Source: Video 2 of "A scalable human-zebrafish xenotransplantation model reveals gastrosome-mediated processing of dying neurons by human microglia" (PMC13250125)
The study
The authors differentiate human induced pluripotent stem cells into microglia-like cells, inject them into the optic tectum (a brain region) of 2-day-old zebrafish embryos, and image them live in anaesthetised embryos to study their behaviour and how they deal with dying neurons.

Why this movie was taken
It is part of the basic description of the transplanted cells. It shows a group of unedited (wild-type) human cells with cytoplasmic GFP (green). The host is not labelled in the frames; the matching figure panel gives an irf8 mutant embryo, which lacks its own microglia and macrophages, at 3 days post fertilisation, 1 day after injection. Light-sheet microscopy, one 3D view in a box with a grid. Pink spots are software markers placed on cell bodies; not every cell has one. Lines are the tracks of these spots, coloured by time (colour bar, blue early to red late). 34 frames, about 5 min apart; the printed clock runs from 0 to about 2 h 45 min. Scale bar 10 µm.

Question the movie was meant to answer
What do the bodies of the transplanted cells do over time, and do the cells behave alike?

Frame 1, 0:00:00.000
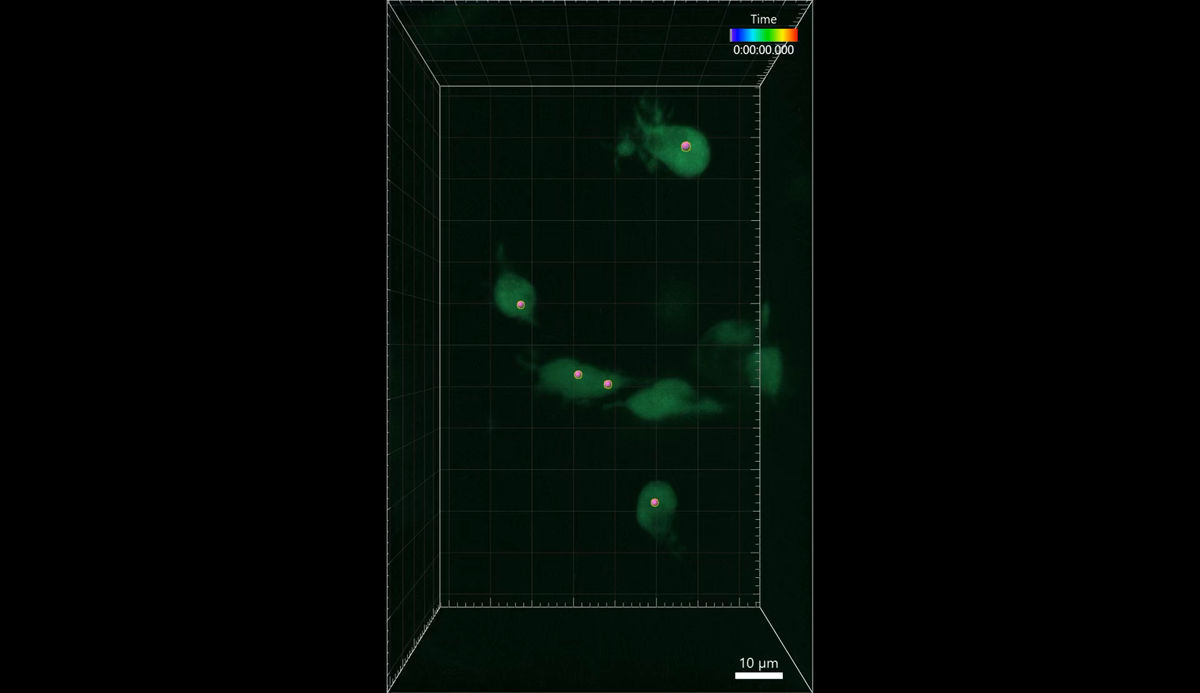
Human microglia-like cells, one day after injection, are settling into a larval zebrafish optic tectum that probably has no microglia or macrophages of its own, if this is the irf8 mutant host of the matching figure. Microglia normally survey brain tissue with processes, engulf dying neurons, and move their bodies when they need to reach a target. In zebrafish's own microglia, thin filopodia are built from actin and thicker branches contain microtubules as well (PMC9674339). In young brains microglia are often compact and mobile, becoming more branched as they mature. Cytoplasmic GFP fills each human cell, so it reports body and process shape; neurons and any corpses between them are invisible. The movie asks whether the bodies stay put or travel, and whether all cells do the same.

The cells already differ in shape. About seven are visible, with bodies roughly 8–15 µm across. The uppermost has a round body and a tuft of branched, knobbed processes on one side, so its protrusive activity is polarised, perhaps for probing or engulfment. Two others are compact with only short extensions. In the middle, two elongated cells lie nearly end to end with tapered processes, a shape that fits migration or squeezing between neurons. One of these bodies carries two markers, so it may be two overlapping cells. Movement cannot yet be judged from a single time point.

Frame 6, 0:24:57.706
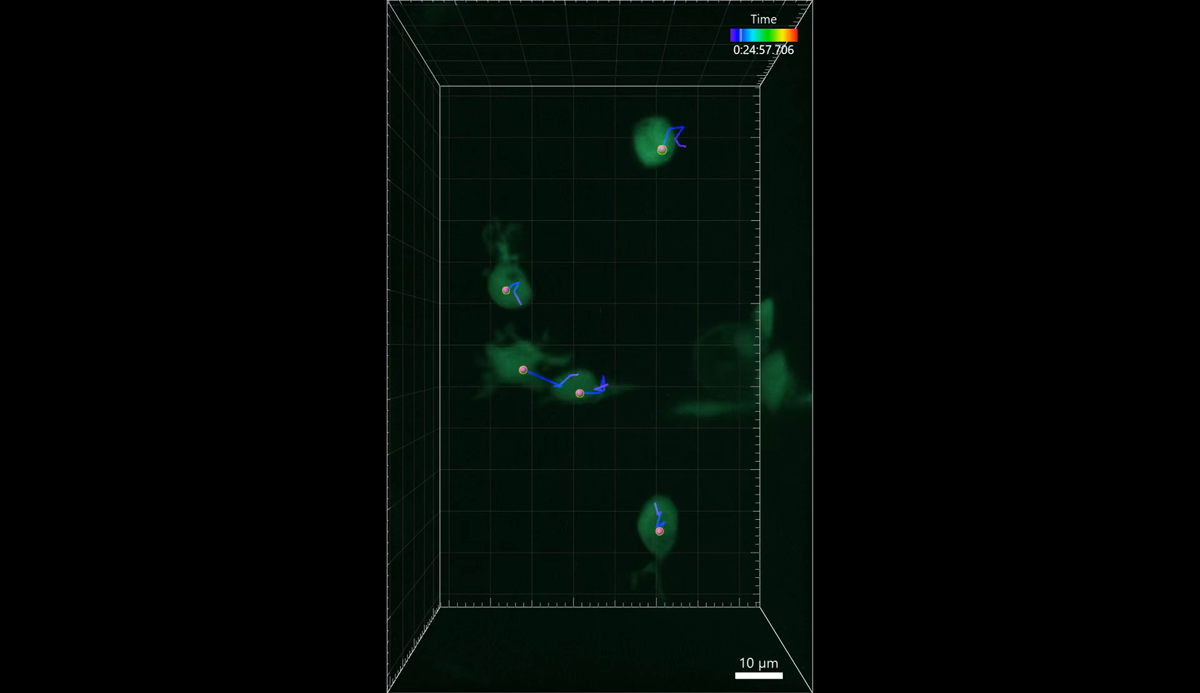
The cells move to different degrees, and in the clearest case a protrusion precedes body movement. The two-marker body resolves into two cells by about 10 min, supporting the overlap suggested earlier. The left one extends a ring-like protrusion, then a ruffled, branched front, while its body barely advances. Between 20 and 25 min the body shifts about 9–10 µm into that front, and its partner follows by about 4 µm. This fits actin-driven extension and attachment, followed by myosin contraction pulling the body through, though neither protein is labelled.

The uppermost cell extends long processes by 5–10 min, withdraws them, and rounds up about 5 µm toward their side. A dark hollow at its edge at 15 min could be a cup or vacuole; engulfment is unproven. Its left neighbour keeps remodelling its tuft with little body displacement, while the lowest cell drifts a few micrometres toward its regrowing process. The unmarked spindle-shaped cell thins and largely disappears from its original place, perhaps by migrating away or deeper.

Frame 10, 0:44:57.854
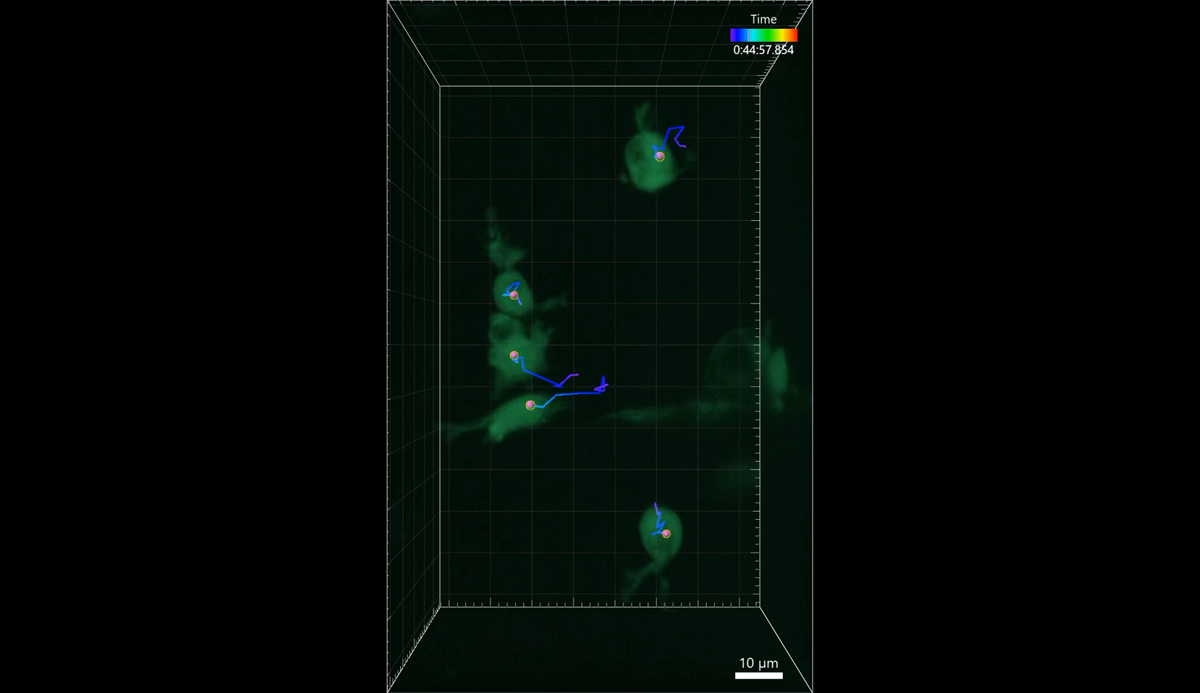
The two migrating cells now diverge: the partner keeps travelling while the former leader parks and remodels. The partner sends a process ahead by 30 min, stretches into it by 35 min, branches its tip at 40 min, and ends about 10 µm along. This repeats the protrusion-then-body sequence in a second cell, supporting stepwise crawling. It passes beneath its neighbour, so the two are not simply drifting with the tissue.

The former leader moves only about 3–4 µm, then raises curved arms at 40 min that appear to close into a ring by 45 min, beside the tufted cell. This could be a phagocytic cup around an unlabelled corpse, or merely folded ruffles. The uppermost cell elongates, becomes ragged, then rounds up a few micrometres away with a dark hollow, perhaps a vacuole.

The tufted and lowest cells keep remodelling processes around nearly stationary bodies, so probing does not require travel. A long, thin process also appears from the unmarked cells opposite.

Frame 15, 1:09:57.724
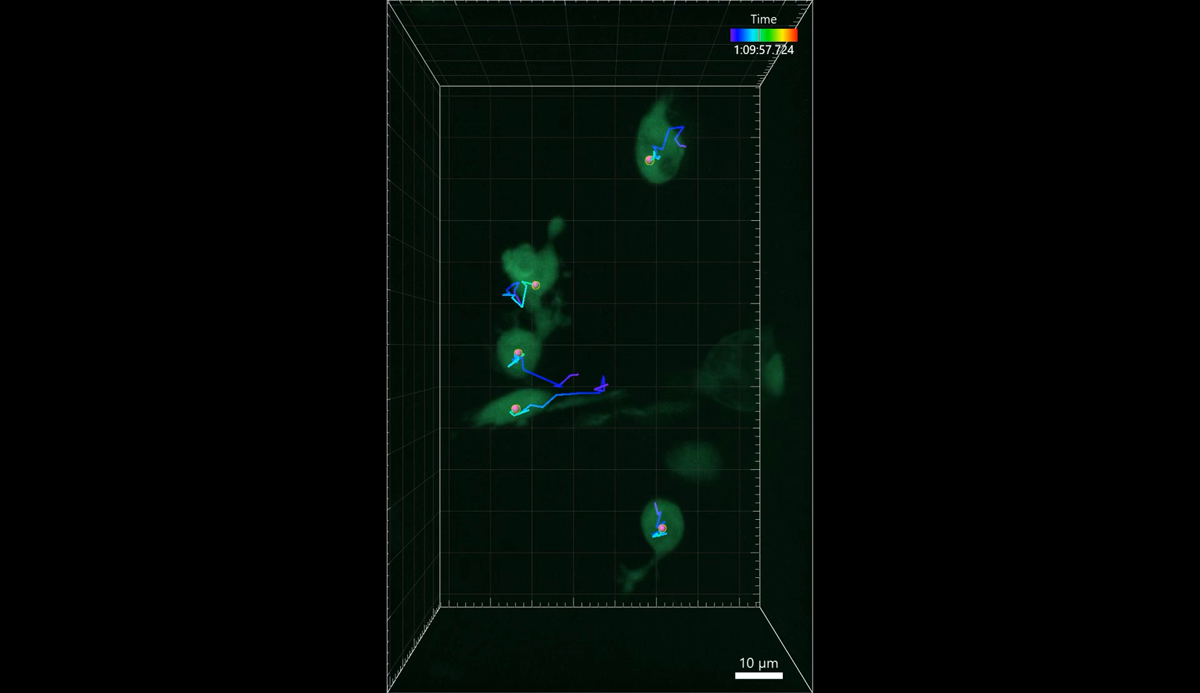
The cells exchange roles: the tufted cell, almost stationary until now, advances, while both earlier migrants stay nearly put. Motility therefore seems to be an intermittent state rather than a fixed cell type. The tufted cell gathers its branches into a clump by 55 min, then by 60 min its body stretches into that side and sends out a long hooked process. A bright cup rises at 65 min and becomes a broad, lobed front by 70 min, with the body about 5–7 µm along. Actin-driven ruffling probably powers this; the cup could be engulfing something unlabelled, but no cargo is visible.

The former leader loses its ring by 50 min and rounds up, leaving no obvious vacuole. This fits either a ruffle or an abandoned phagocytic cup; zebrafish's own microglia abort about 40% of their cups (PMC9674339). Its partner slows to about 3 µm, withdraws its front by 60 min, then regrows processes at both ends, perhaps repolarising. The uppermost and lowest cells keep probing with changing processes around nearly fixed bodies. In the uppermost, a sharp dark hollow about 4 µm wide is present at 65 and 70 min, which could be a vacuole or phagosome.

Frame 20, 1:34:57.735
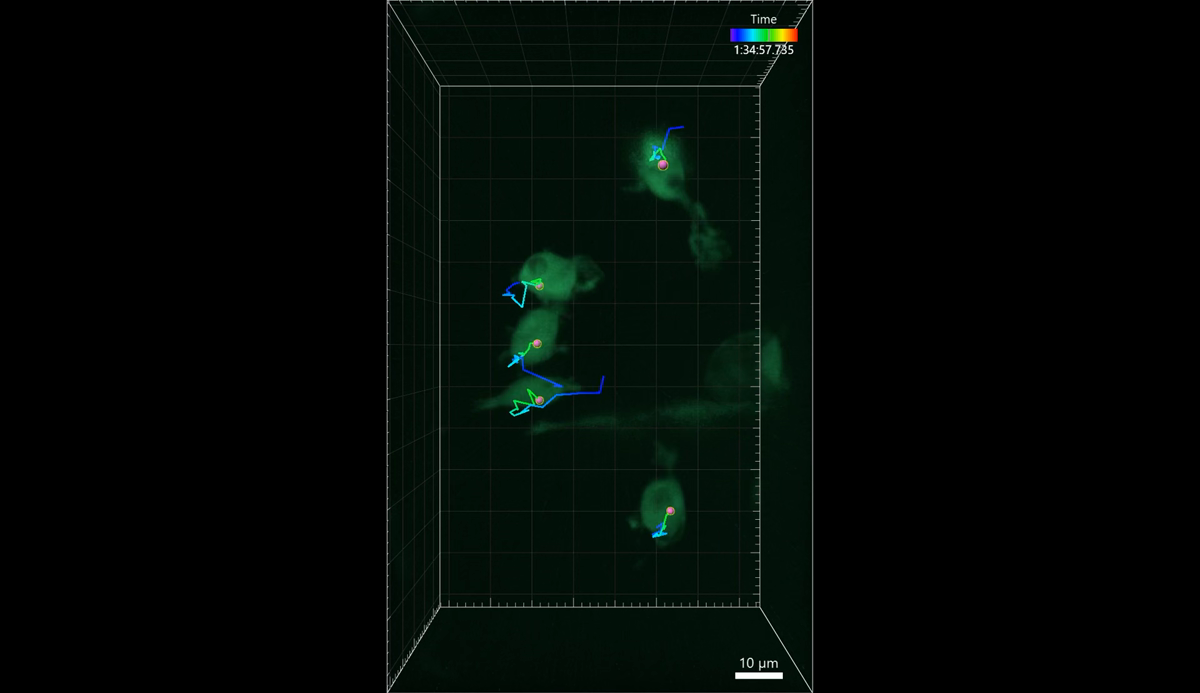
Every marked cell now repolarises, and most bodies shift only about 4–5 µm, so a travelling cell can resume or reverse. The former leader's branched process thickens as its body stretches into it by 85 min, again protrusion first. Its partner turns partly back along its old path. The lowest cell withdraws its process, grows a new one opposite by 90 min and follows it, while a rounded hollow becomes clear in its body by 95 min. The uppermost sprouts several short processes, then commits to one about 15 µm long with a lacy, looped tip by 95 min; its own hollow persists near the base of that process.

The tufted cell raises a ring-shaped arm at 75 min. By 80 and 85 min a hollow lies within its spiky arms, and by 90 and 95 min the rounded body encloses it as a sharp-edged hole about 4–5 µm wide, while new ruffles form on the other side. This order is what a cup closing at the cell body would produce, so a phagosome is more plausible here than for the leader's ring. A vacuole remains possible, as no cargo is labelled; the nucleus is less likely, since this body was evenly filled before.

An unmarked oval cell glides away by roughly 10 µm and leaves view, so the tracks miss some travel.

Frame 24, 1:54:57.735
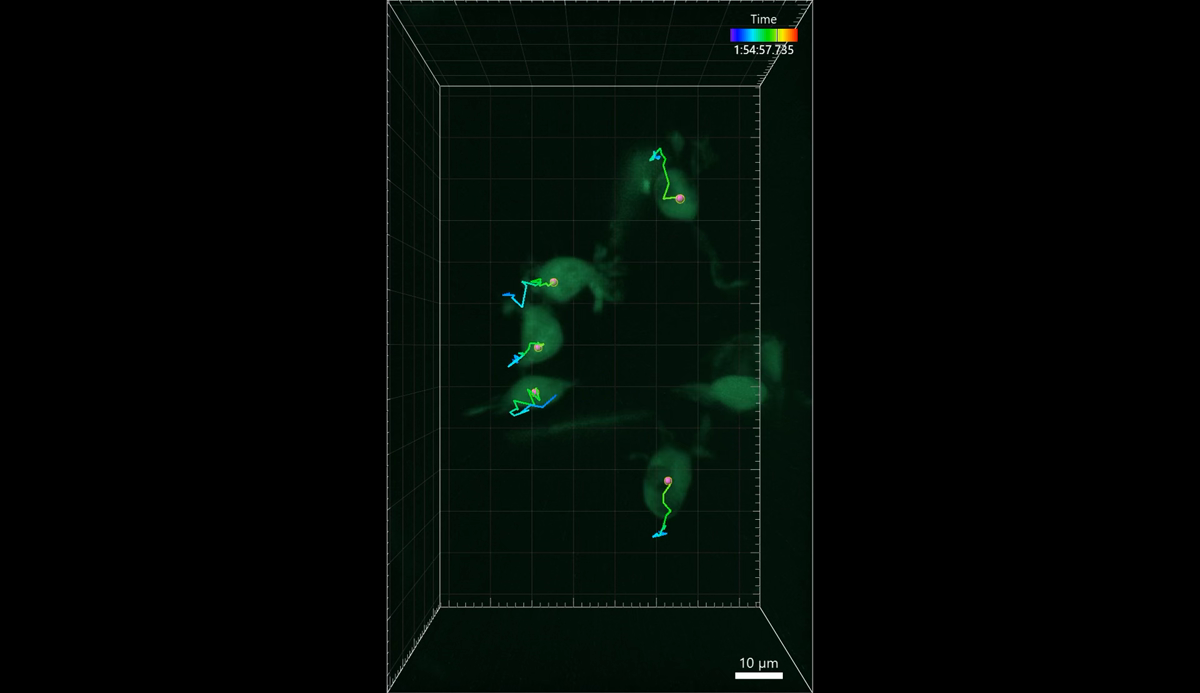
The most active bodies have swapped again: the uppermost and lowest cells, long confined to probing, now travel about 8 and 6 µm, while the two early migrants shift only 1–2 µm. This supports intermittent motility. The lowest cell's leading process broadens by 100 min, with a loop curling at its front, and its body follows. The loop opens into two horns by 105 min. The earlier hollow stays in the body, so the cell travels with it.

The uppermost body also moves toward its lacy process, which breaks into beaded strands and shrinks by 105 min. A thin, hooked process follows by 115 min, so the first was probably exploratory and was not kept. A dim, spiky companion separates from the uppermost cell from 100 min and elongates toward the tufted cell, leaving a marked body with only about 60% of its former outline area. Earlier shapes there may therefore have mixed two overlapping cells; division is less likely, as no mitotic stage was seen.

The tufted cell's hollow is still visible at 100 min but gone by 105 min. It may have shrunk, collapsed or turned out of view, so its fate does not settle whether it was a phagosome. The body advances 3–4 µm into a front that curls into a loop at 110 min, then opens into fingers, again resembling ruffling. An unmarked cell also comes into view opposite, rounding and then tapering toward the group.

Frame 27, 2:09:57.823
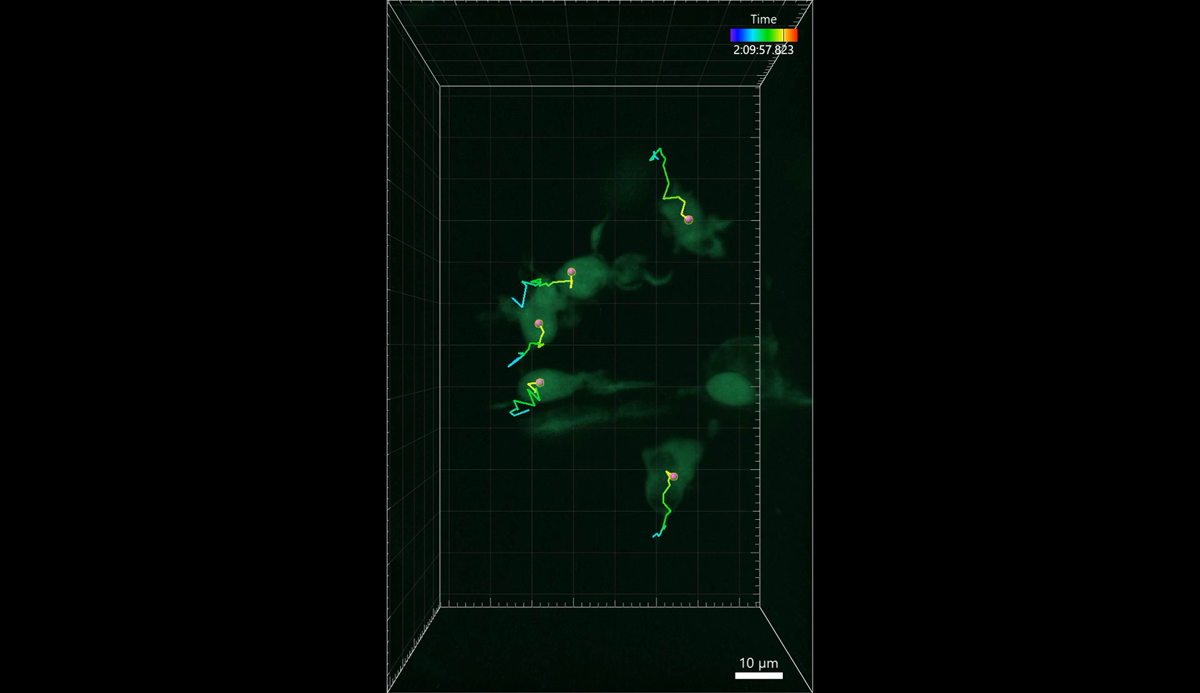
The uppermost cell completes a crawling step, and this time keeps the process that guides it. Its hooked process thickens by 2 h, becomes a broad, loop-ended trunk by 2 h 05 min, and the body then moves about 5–7 µm into it, ending with a ragged front. Here the process that widened guided the body, whereas the earlier lacy one was abandoned, but one step cannot show that widening marks commitment.

The former leader resumes travel, moving about 5 µm and sending a broad process up to the tufted cell. They overlap in this view, but contact is unproven. The tufted cell forks its front, then rounds up about 4 µm along, with a new ring about 6 µm wide ahead; given its earlier transient loops, a ruffle is as likely as a phagocytic cup.

The partner barely shifts while extending a long process toward the unmarked cell opposite, whose own process swells, then withdraws. The lowest cell slows and broadens its front. Its dark hollow persists throughout, with a second dim area toward its rear. Vacuoles or phagosomes fit better than the nucleus, because this body was evenly filled in the first hour. The dim companion fades within 5 min, probably moving out of view.

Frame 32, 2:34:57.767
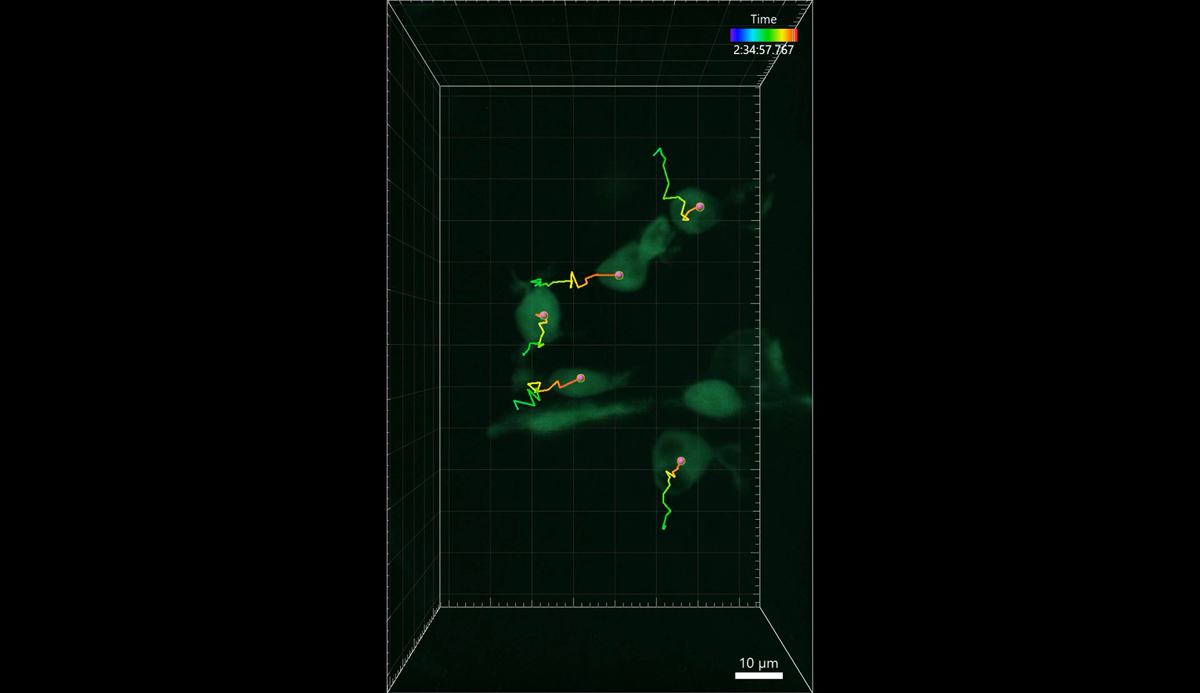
The tufted cell makes its longest run so far, about 10 µm, after several competing fronts. Its ring is gone by 2 h 15 min, which fits a ruffle or an aborted phagocytic cup. It then holds a knobbed process and a second side process, turns three-cornered by 2 h 25 min, and pulls its rear in as the body follows the front aimed at the uppermost cell. By 2 h 35 min a thick, looped trunk reaches close to that cell; contact or attraction is unproven.

The partner resumes travel, moving about 8 µm along its earlier long process. The unmarked cell opposite extends a branched process toward it, then retracts this and rounds up about 4 µm closer. Alongside the partner, a long, faint unmarked streak brightens and thickens into a spindle-shaped cell body, either crawling along its own process or rising from another depth.

The uppermost cell loses its ragged front by 2 h 15 min. A rounded hollow about 5 µm wide sits at that end at 2 h 15 and 2 h 20 min, where the loop had been, and is gone by 2 h 25 min as the cell rounds and backs up 2–4 µm. A widened process therefore does not fix its course. The former leader withdraws its spikes and rounds up, barely moving. The lowest cell, its hollow still present, creeps 3–4 µm and grows a thin branched process sideways.

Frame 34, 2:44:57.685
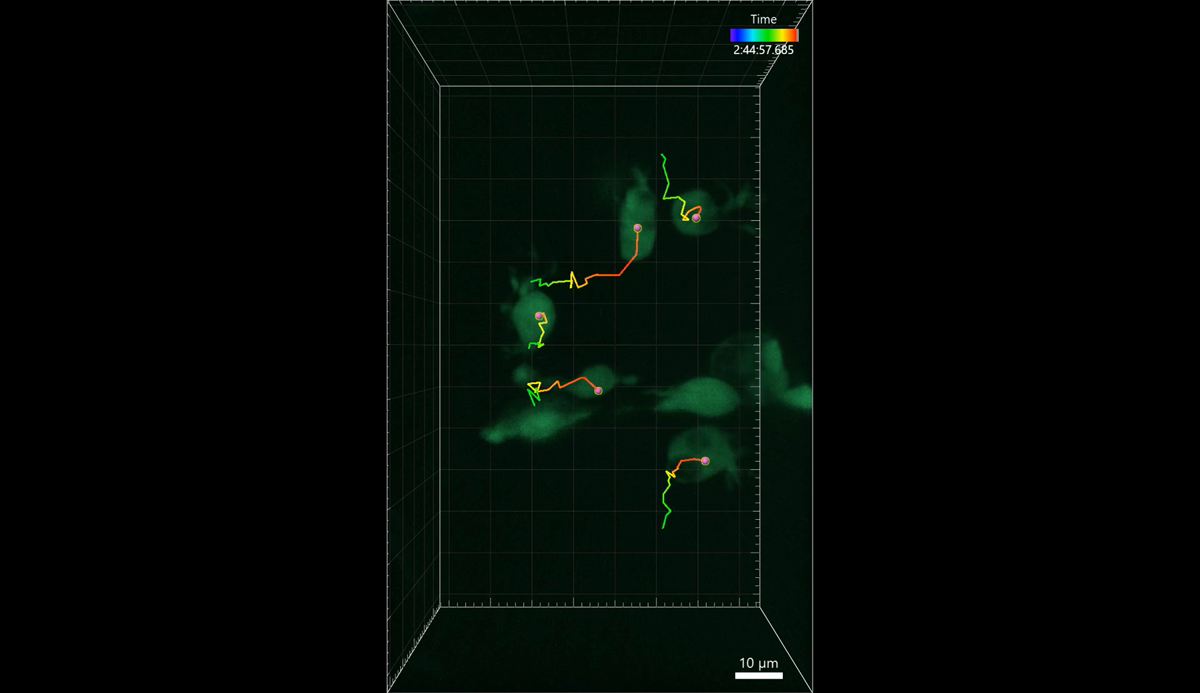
The tufted cell keeps crawling but changes course, moving about 10 µm in ten minutes. By 2 h 40 min it has lost the trunk aimed at the uppermost cell and grown a knobbed process at an angle to it; by 2 h 45 min its body has stretched into a column along the new process, passing beside that neighbour. This weakens the idea of attraction and suggests that the winning protrusion sets direction, probably through a shift in actin assembly.

The lowest cell broadens its sideways process and its body follows by 4–5 µm, turning from its earlier path, and it carries two hollows with it. The partner shortens and rounds after a small advance. The former leader and uppermost cell barely move yet keep remodelling processes. The unmarked spindle cell alongside the partner is now a thick, bright body with a blunt leading tip.

Across the movie, bodies alternate between parking and protrusion-led steps, out of phase with each other. The cells share this behaviour but differ in timing, direction and distance; no engulfment was proven.

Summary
Human microglia-like cells in the zebrafish tectum repeatedly extend, reshape and withdraw processes, and at intervals pull their bodies into one of them. Actin assembly and myosin contraction probably drive this, with microtubules in the thicker branches as in zebrafish's own microglia (PMC9674339), but none of these is labelled. Two middle cells move first, by about 12–15 µm each between 20 and 45 min, while their neighbours mostly probe in place. The tufted cell advances at 60–70 min as the early movers pause. By 95 min most cells are repolarising, and by 1 h 55 min the uppermost and lowest cells are travelling. The tufted cell makes the longest run after 2 h 10 min, turning at the end as a new process replaces its previous front. Some processes guide the body and others are abandoned, so protrusion alone does not commit a cell to move. Rings and hollows come and go, and some hollows appear where an arm or loop has just curled, but no cargo is visible, so engulfment remains unproven. The host's lack of microglia is inferred from the matching figure.

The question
The movie answers this partly. The bodies are mobile: they pause, step, turn and sometimes reverse. All five marked cells share this behaviour but differ in timing and reach. From the first to the last frame, net displacement in this view is roughly 29 µm for the tufted cell, 14–17 µm for the uppermost, former leader and lowest cells, and only 2–3 µm for the partner, which travelled out and came back. Their path speeds are closer together, about 0.2–0.4 µm per minute at this 5-min sampling, so the cells differ more in how far they get than in how much they move. The 0:45, 1:35, 2:10 and 2:45 frames show these differences. Five tracks over less than three hours in one view cannot define stable subtypes, and unmarked cells are missed.

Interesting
1. The partner ends near its start after an excursion of about 20 µm. This could be local patrolling or chance reversal. I am confident of the return in this view, but not of its purpose. Longer 3D tracks compared with random-walk models, alongside labelled neurons, would test this.

2. An unmarked cell's thin process is over 30 µm long at 45 min. The faint streak on this line later reaches about 20 µm further, brightens from about 2 h, and becomes a thick spindle-shaped body at its far end. The body may have moved through its process, or another cell may have entered from a different depth. My confidence is low. Sparse multicolour labelling with a nuclear marker would separate these.

3. Hollows about 4–6 µm wide appear at different times: in the uppermost cell from 1 h 05 to 1 h 35 min, in the tufted cell from 1 h 20 to 1 h 40 min after a ring-shaped arm, and in the lowest cell from about 1 h 35 min to the end, by then as two. They could be phagosomes or empty vacuoles. Nuclei are less likely, because the tufted and lowest bodies were evenly filled before. In the study's engulfment movie, a similar GFP rim encloses a labelled corpse, but another hollow in the same cell shows no label, so shape alone cannot decide. A dim, round shell also persists among the unmarked cells opposite, perhaps a cell with a large vacuole or one wrapped around something. Membrane, lysosomal and dying-neuron markers would distinguish these.

